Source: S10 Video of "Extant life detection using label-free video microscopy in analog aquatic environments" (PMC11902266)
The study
The authors take a field-deployable off-axis digital holographic microscope (405 nm laser, no labels) to extreme aquatic sites and ask whether motion, shape and optical properties can serve as signs of living microbes. In some samples they add stimuli such as heat or nutrients.

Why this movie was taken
It is a chemotaxis test on unstained water from a hot saline spring at the Salton Sea, California (pool at 39°C, pH 6.9, 3.4% NaCl), containing a mixed natural community of small and large microbes. A needle or pulled glass pipette filled with L-serine in 1% agarose was put in the sample chamber as a point source; the frames do not label it. Single greyscale panel, with no fluorescent marker; contrast comes from absorption and scattering, and out-of-focus objects give fringes. Time lapse, 1 frame every 30 s; the printed number (0 to 99) appears to be the frame number, giving about 50 min, although the text mentions 60 min. Temperature during filming is not stated. Scale bar 50 µm.

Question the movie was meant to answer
Do the microbes in this sample respond to a serine source, and if so how, where and when?

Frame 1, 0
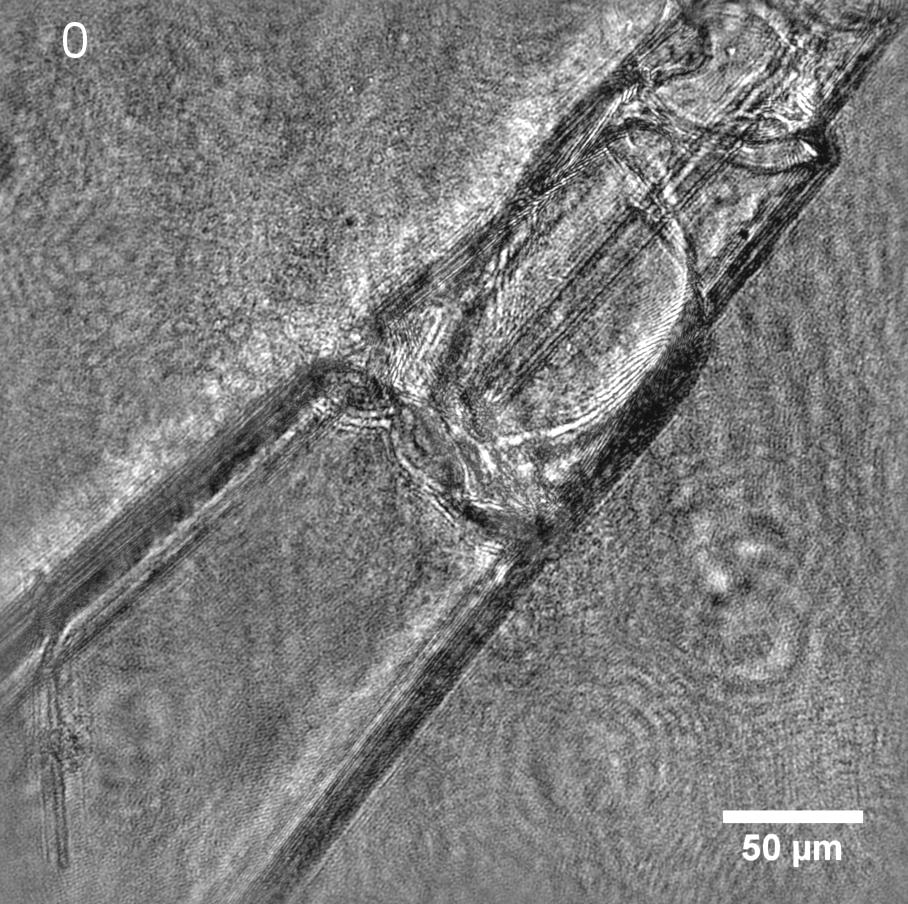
The system is a wild microbial community from a hot, saline spring, here meeting a point source of L-serine. Serine should diffuse out of the agarose and cover 100 µm in seconds, so the gradient around the source may already be established. In well-studied bacteria such as *E. coli*, membrane chemoreceptors sense serine and act through CheA and CheY on the flagellar motor, lengthening runs up the gradient; cells then gather where this food amino acid is richest. Whether these spring microbes carry comparable receptors is unknown, and larger grazers could instead respond to gathered prey.

Small cells may already be gathered loosely. The glass source crosses the field, and where its straight shank meets the bulb, possibly the opening, the water outside both walls is coarse-grained; water along the shank and farther out is finer. Laser scatter from the glass could add to this, and cells may have arrived before filming began. No dense layer lines the walls. A small granular clump beside a thin line across the shank could be cells or mineral debris, and the ring fringes come from objects out of focus. One frame cannot show swimming, and at 30 s intervals a fast swimmer could cross the field unseen, so the useful evidence will be where grain keeps changing and whether it lasts.

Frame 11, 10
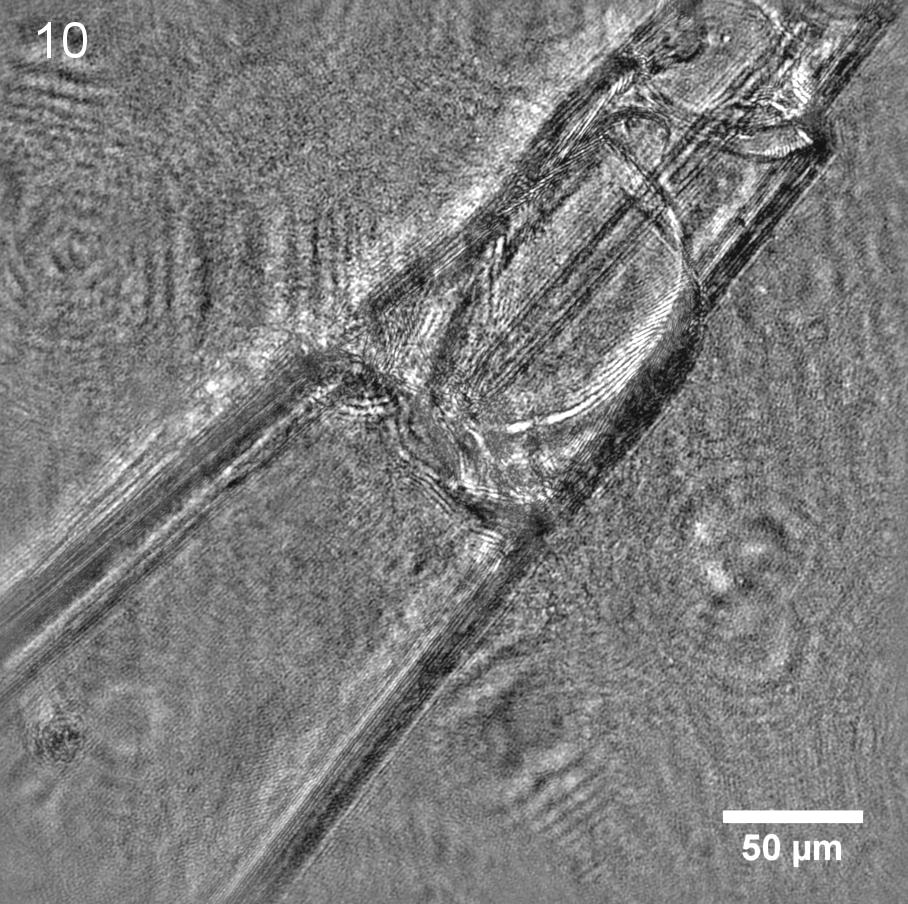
Long, thin, apparently living bodies glide past the serine source and reverse. The line beside the granular clump is one: roughly 100 µm long, it slides lengthwise above or below the glass, outward until its end leaves the field, then within about 30 s it shifts some 60 µm the other way and is gone by now. A blurred body outside the lower wall behaves alike: it arrives from open water by clock 4, pauses 40–50 µm from the glass, then withdraws along its own axis at about 2 µm/s. Such reversals favour self-propelled gliding, as known in filamentous bacteria and pennate diatoms; identity is a guess. The clump is probably stuck, so its stillness says little about flow. Neither retreat shows attraction to serine, but another body reached the upper shoulder at clock 5 and is still there, paused or attached.

Small cells probably already form a loose cloud. Grain beside the junction of shank and bulb changes from frame to frame about twice as strongly as along the shank, so small objects move there. Scatter from glass alone would follow the whole wall. Arrival was therefore early, perhaps before filming, and cannot be timed.

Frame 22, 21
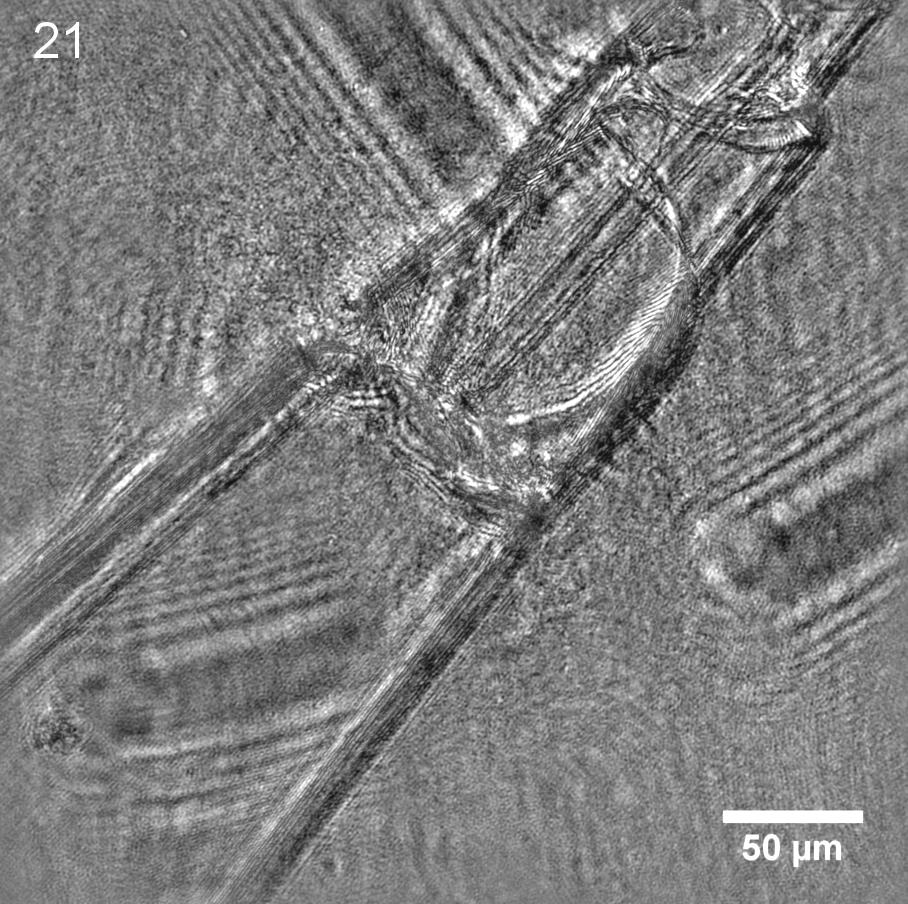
Large, elongated bodies keep moving in around the serine source, some lingering and some turning back. The one beside the upper shoulder stays until clock 15, about five minutes in all, then leaves. Another enters at the upper water edge, extends toward the source until clock 13 and draws back. Later a long band lies diagonally against the upper glass wall and stays there for about the last minute; it could be the same body after turning, or another. A blurred body that lingered beside the lower wall slips away from the source. In the last minute two more appear, one across the shank and one in the water beyond the lower wall. They lie out of focus, so diffraction exaggerates their width.

The bodies move different ways at once, which favours self-propulsion over bulk flow. Attraction to serine is possible, but lingering happens away from the junction too, and random gliding or sticking to glass would also bring bodies here. The small-cell cloud outside the upper shoulder strengthens slightly after about clock 15, by roughly 10–15%, even though the fringes of the lingering body have gone. A few more swimmers drawn up the gradient would fit.

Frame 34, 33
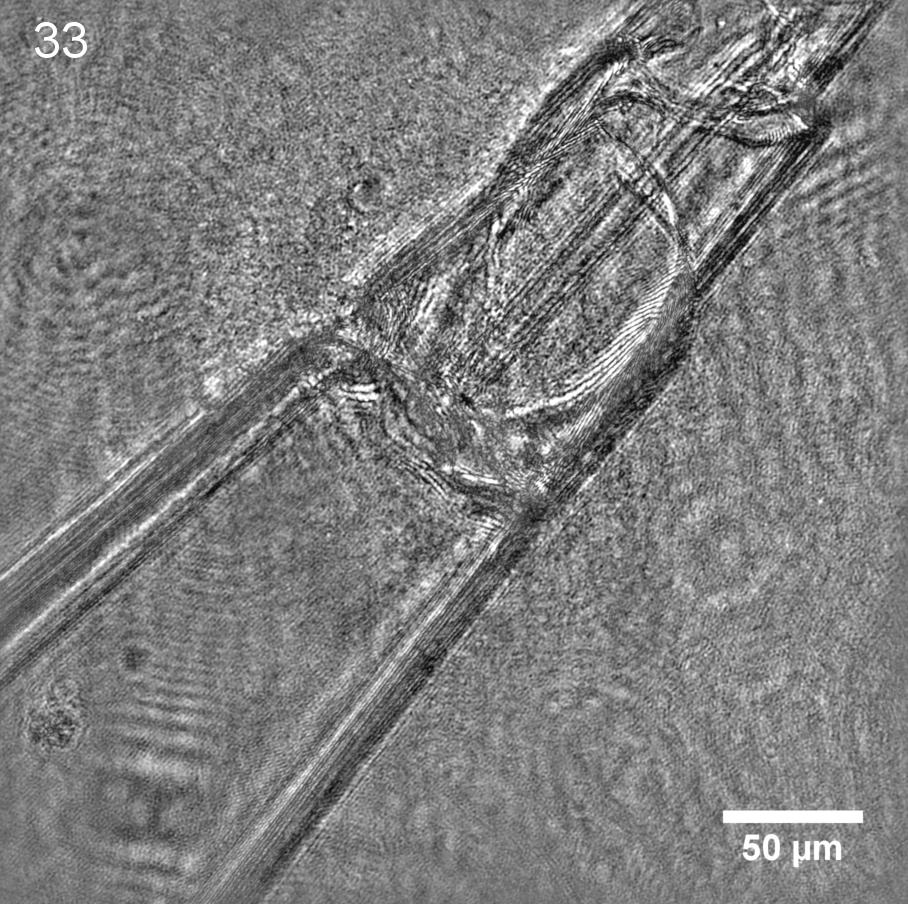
The long bodies pass the serine source and leave, while small cells keep their cloud around it. One band slides beneath or above the glass: its front emerges on the far side, it stretches some 200–250 µm across the source if it is a single body, and about a minute later its rear end is departing. That implies roughly 1.3–2 µm/s, within the 1–3 µm/s commonly recorded for gliding filaments (PMC4561352), though its identity remains a guess. Other bodies cross at different angles and in different directions, so one common flow is unlikely. Passing through argues against lasting capture by serine. Band ends repeatedly coincide with a faint ring that was there before and remains afterward, perhaps a stuck object they pivot against.

Coarse, changing grain still surrounds the junction of shank and bulb, clearest outside the upper shoulder and weaker outside the lower wall, and finer farther out. It persists when the bands go, so their fringes do not cause it, and its strength is close to that of a few minutes ago. Small cells swimming with a bias up the gradient would fit; slowing near the source or growth on leaked serine remain possible.

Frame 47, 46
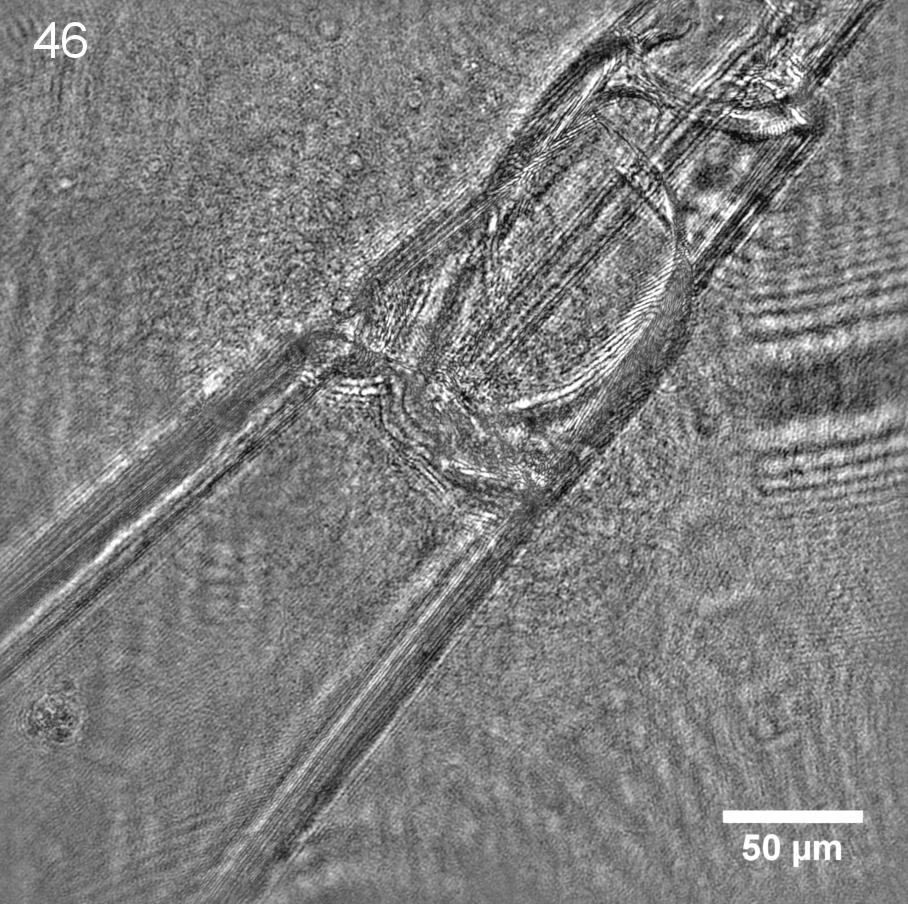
Small cells remain gathered loosely around the serine source, without clear gain over these 6.5 minutes. Changing grain is strongest outside the upper shoulder, falls to about half some 65 µm into the water and fades by roughly 100 µm; a smaller patch lies outside the lower wall at the same junction. Walls farther along the shank lack it, so scatter from glass explains it poorly. The cloud is centred where serine may leave the source, and swimmers biased up the gradient, with arrivals balancing departures, fit best; slowing or trapping there could look similar. Small ringed objects dot the cloud, perhaps larger or defocused cells.

Long bodies still come and go; one crosses the shank in about two minutes at roughly 2 µm/s. Two others stay. A blurred one lies within about 20 µm of the junction, across the shank, from clock 34 to 41 and then leaves. Another arrives in the water beyond the bulb, shifts some 25 µm, then stays almost still for over three minutes. They may have paused or stuck to a surface; a few resting bodies are not evidence of attraction to serine.

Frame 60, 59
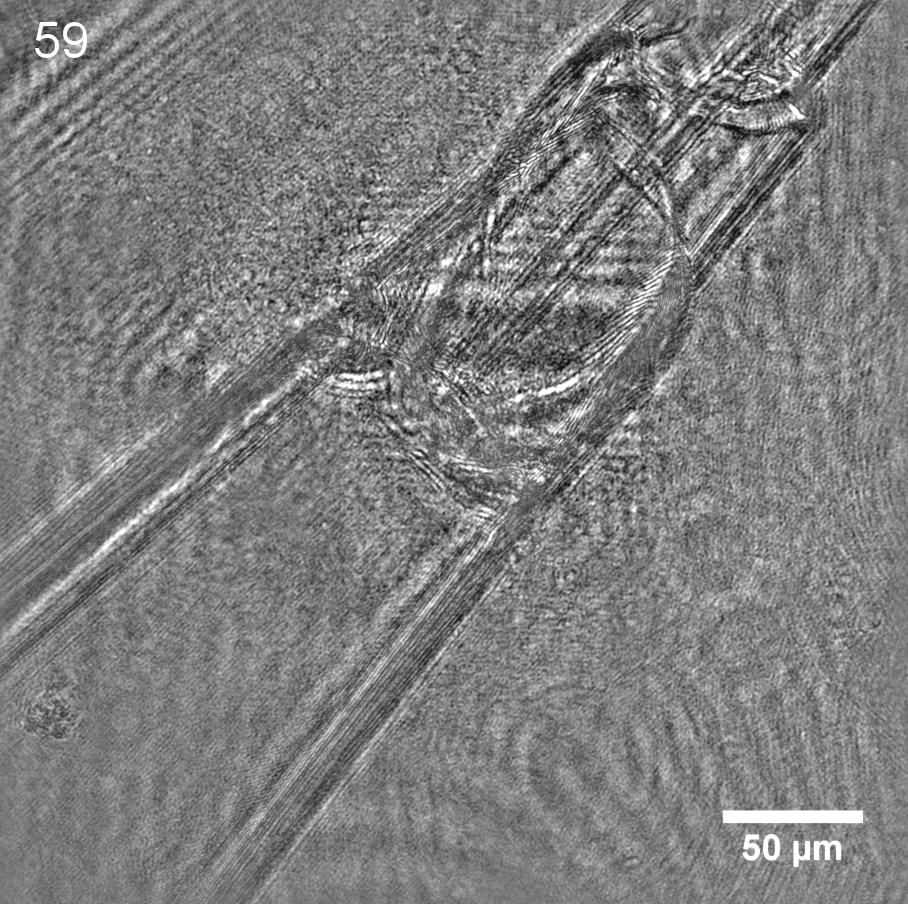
The long gliders can pause, cross the serine source and turn back, so repeated visits need not mean a stream of new arrivals. The body resting beyond the bulb stays until about clock 52, more than six minutes in all; then a band of matching angle and width, about 115 µm long, crosses beneath or above the glass. By clock 57 it lies wholly past the shoulder; a minute later it is returning, and now it is back over the bulb. If it is a single body, as its constant length suggests, it travels at roughly 2 µm/s and reverses along its own axis. Known gliding filaments reverse spontaneously and sometimes stay stopped for long (PMC12286601), so neither the rest nor the return is more than weak evidence of attraction. Another body lies along the upper wall briefly, and one then lingers farther out, parallel to it.

The small-cell cloud persists outside the upper shoulder and the lower wall, without clear thickening or a sharp band at the glass. Arrivals may roughly balance departures, probably because the serine gradient is broad and shallow.

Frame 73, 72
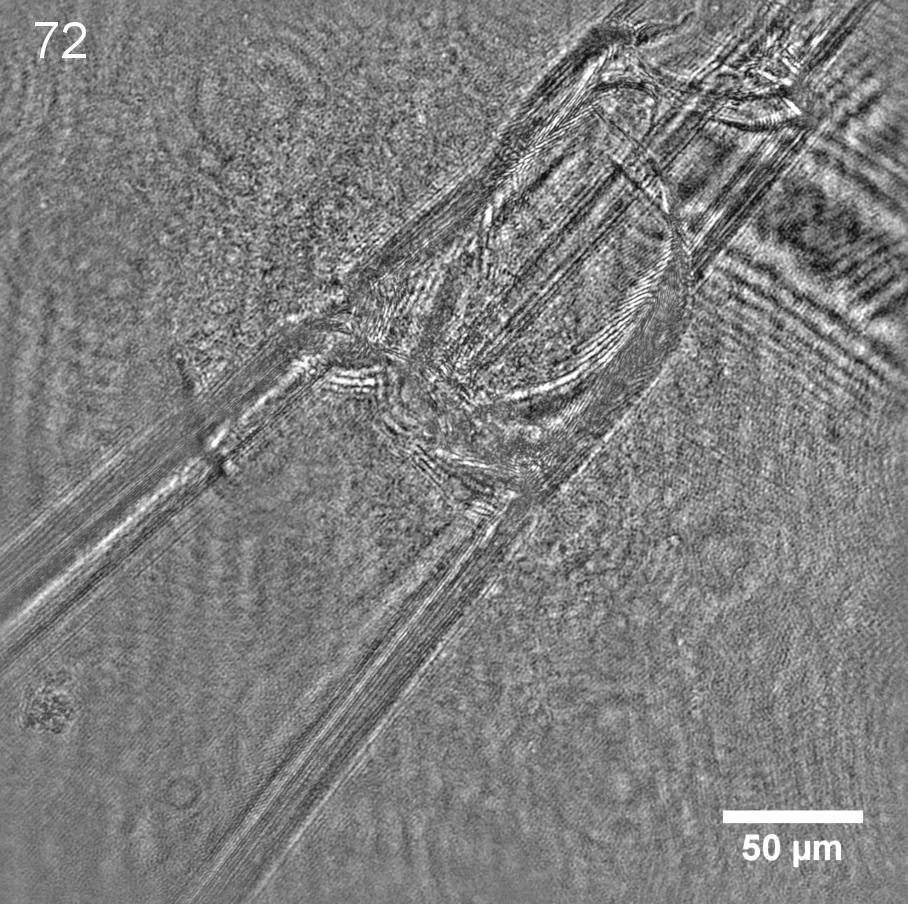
Small cells still appear to be held around the serine source, and their cloud is not expanding. Changing grain outside the upper shoulder is as strong as before, while 75–100 µm out it is slightly weaker; it shows in moments free of passing bands. Arrivals and departures near a steady, shallow serine gradient could hold such a cloud at constant size, although slowing near glass could look alike. Passive grains of bacterial size would be expected to spread outward over this time unless they were being replaced. No tight layer marks the wall, perhaps because cells keep swimming in and out.

Long gliders still do not settle. One leaves the bulb for open water, and another crosses the upper part of the source at a different angle. A third, or the same one returning, lies outside the upper wall, then its tip emerges across the glass at about 1.5 µm/s and leaves the field, its trailing part still near the source, with no sign of stopping for serine. A thin, sharper body about 40 µm long, new in the last minute or so, lies across the shank wall, probably another filament or needle-shaped cell.

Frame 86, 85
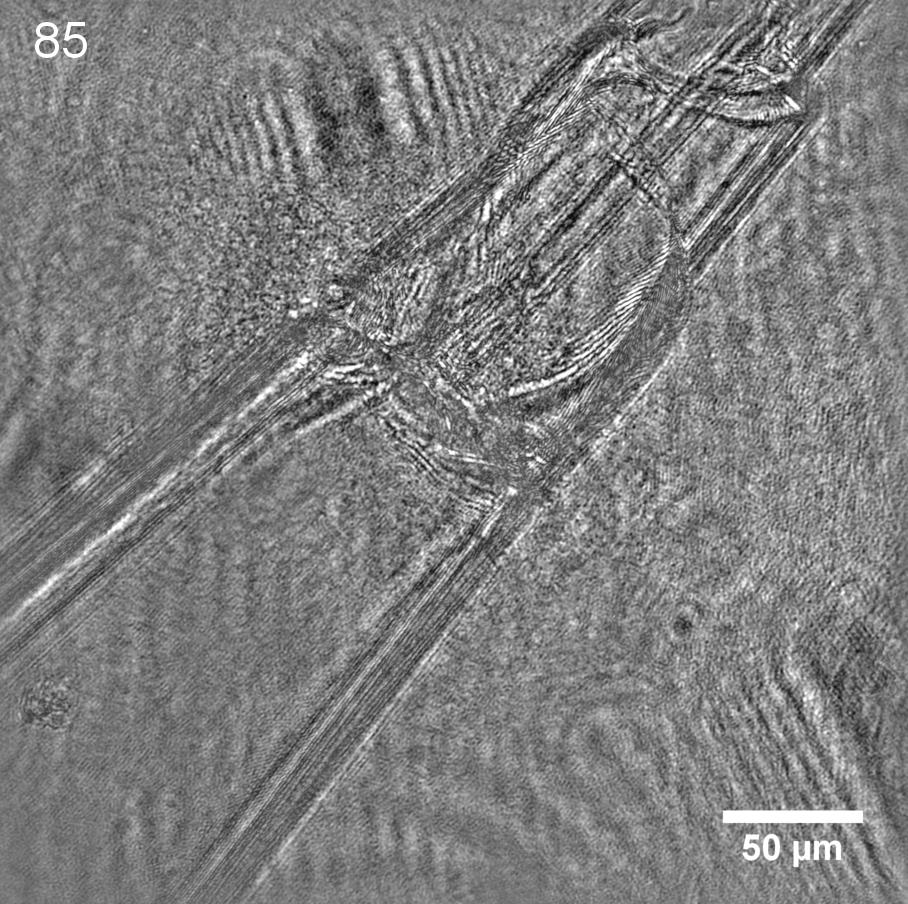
The serine source still holds its cloud of small cells, while the long gliders make their busiest visit so far. Changing grain persists outside the upper shoulder and lower wall after bands clear, including now, with no outward advance. Biased swimming could maintain such a loose cloud, with individual cells continually entering and leaving, though slowing near glass is still an alternative.

The glider that had just crossed the bulb backs out along its own axis at clock 73–74, another reversal. Between clock 75 and 81 several long bodies cross the bulb at different angles, one running along the shank. One lies outside the lower wall at clock 83, reaching well into open water; by clock 85 what is probably its rear end is some 120 µm farther out. If so, it glided away at about 2 µm/s, with no capture by serine. Crowding over the source is brief, and chance or stickiness of glass could produce it.

The thin, sharp body swings away from the shank within a minute, then disappears. It was therefore not firmly stuck along its length, and active movement is likely, although it could have been nudged. From clock 82 another thin body probably lies across the junction, turning slightly.

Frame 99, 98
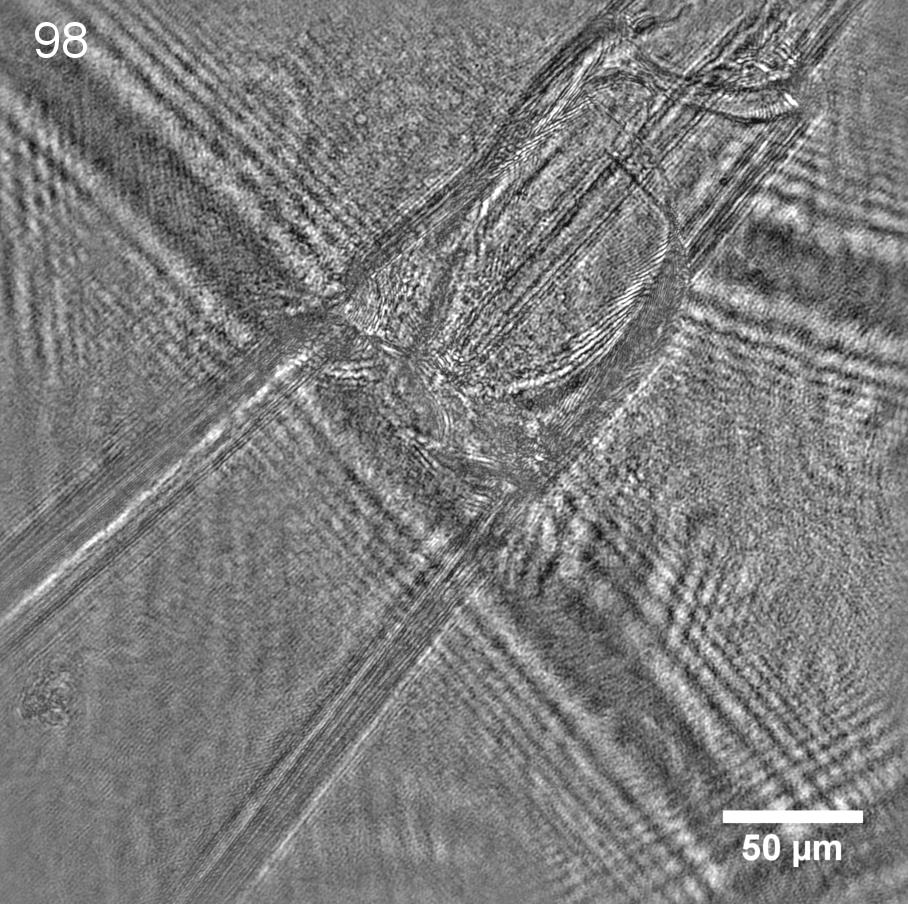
The small cells still hold their loose cloud around the serine source, almost 50 minutes into the test. At clock 92, with no long body nearby, coarse grain remains outside the upper shoulder and lower wall while distant water stays finer, so passing fringes cannot explain it. The cloud neither tightens nor clearly spreads. Continued swimming biased up a shallow gradient, with cells constantly exchanging, would maintain it; slowing near glass remains possible.

The long gliders visit in bouts. One crosses the shank around clock 87–89 and is gone by 92. By 94 two lie outside the lower wall. The front of one crosses beneath or above the glass by 96 and spans the field by 98, advancing 70–100 µm every 30 s, about 2.3–3 µm/s; if single, it is at least 400 µm long, which favours a filament or chain over one diatom cell. The bodies beyond the bulb change angle between views. None clearly settles, so serine attraction remains unproven for them.

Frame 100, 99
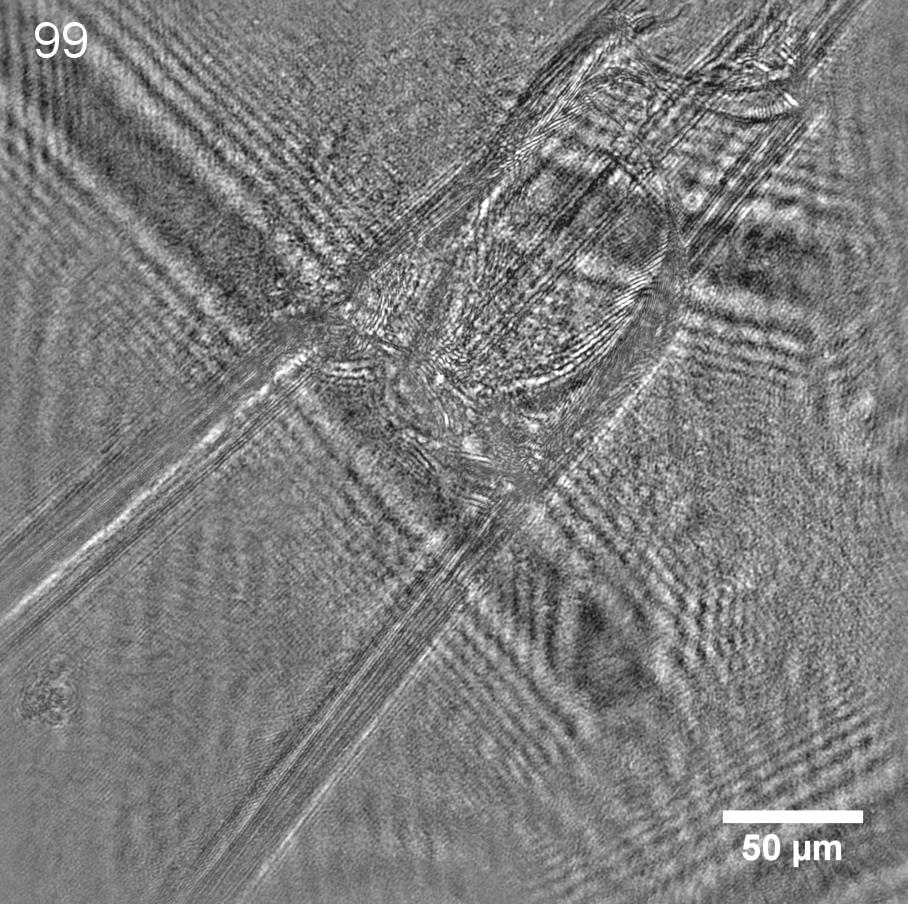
The two long bodies keep gliding, each along its own axis. The one that spanned the field now shows a blunt trailing end in the water outside the lower wall, at least 75 µm nearer the source than half a minute ago. That is 2.5 µm/s or more, in the direction its front had been travelling, so it is probably still passing through; an early reversal would have shown movement the other way. The second body now overlies the bulb, while its far end has drawn in from the field edge. It is roughly 110 µm long if single, so lengths differ widely. The two travel along different axes, which argues against flow carrying them.

Small cells still form a loose, coarse-grained cloud outside the upper shoulder and lower wall. Present from the first frames and sustained for about 50 minutes, this cloud is the best evidence for serine attraction, although without a serine-free control, slowing or trapping at glass remains possible. The gliders visited repeatedly, some resting for minutes, but left again, so their movement does not demonstrate chemotaxis.

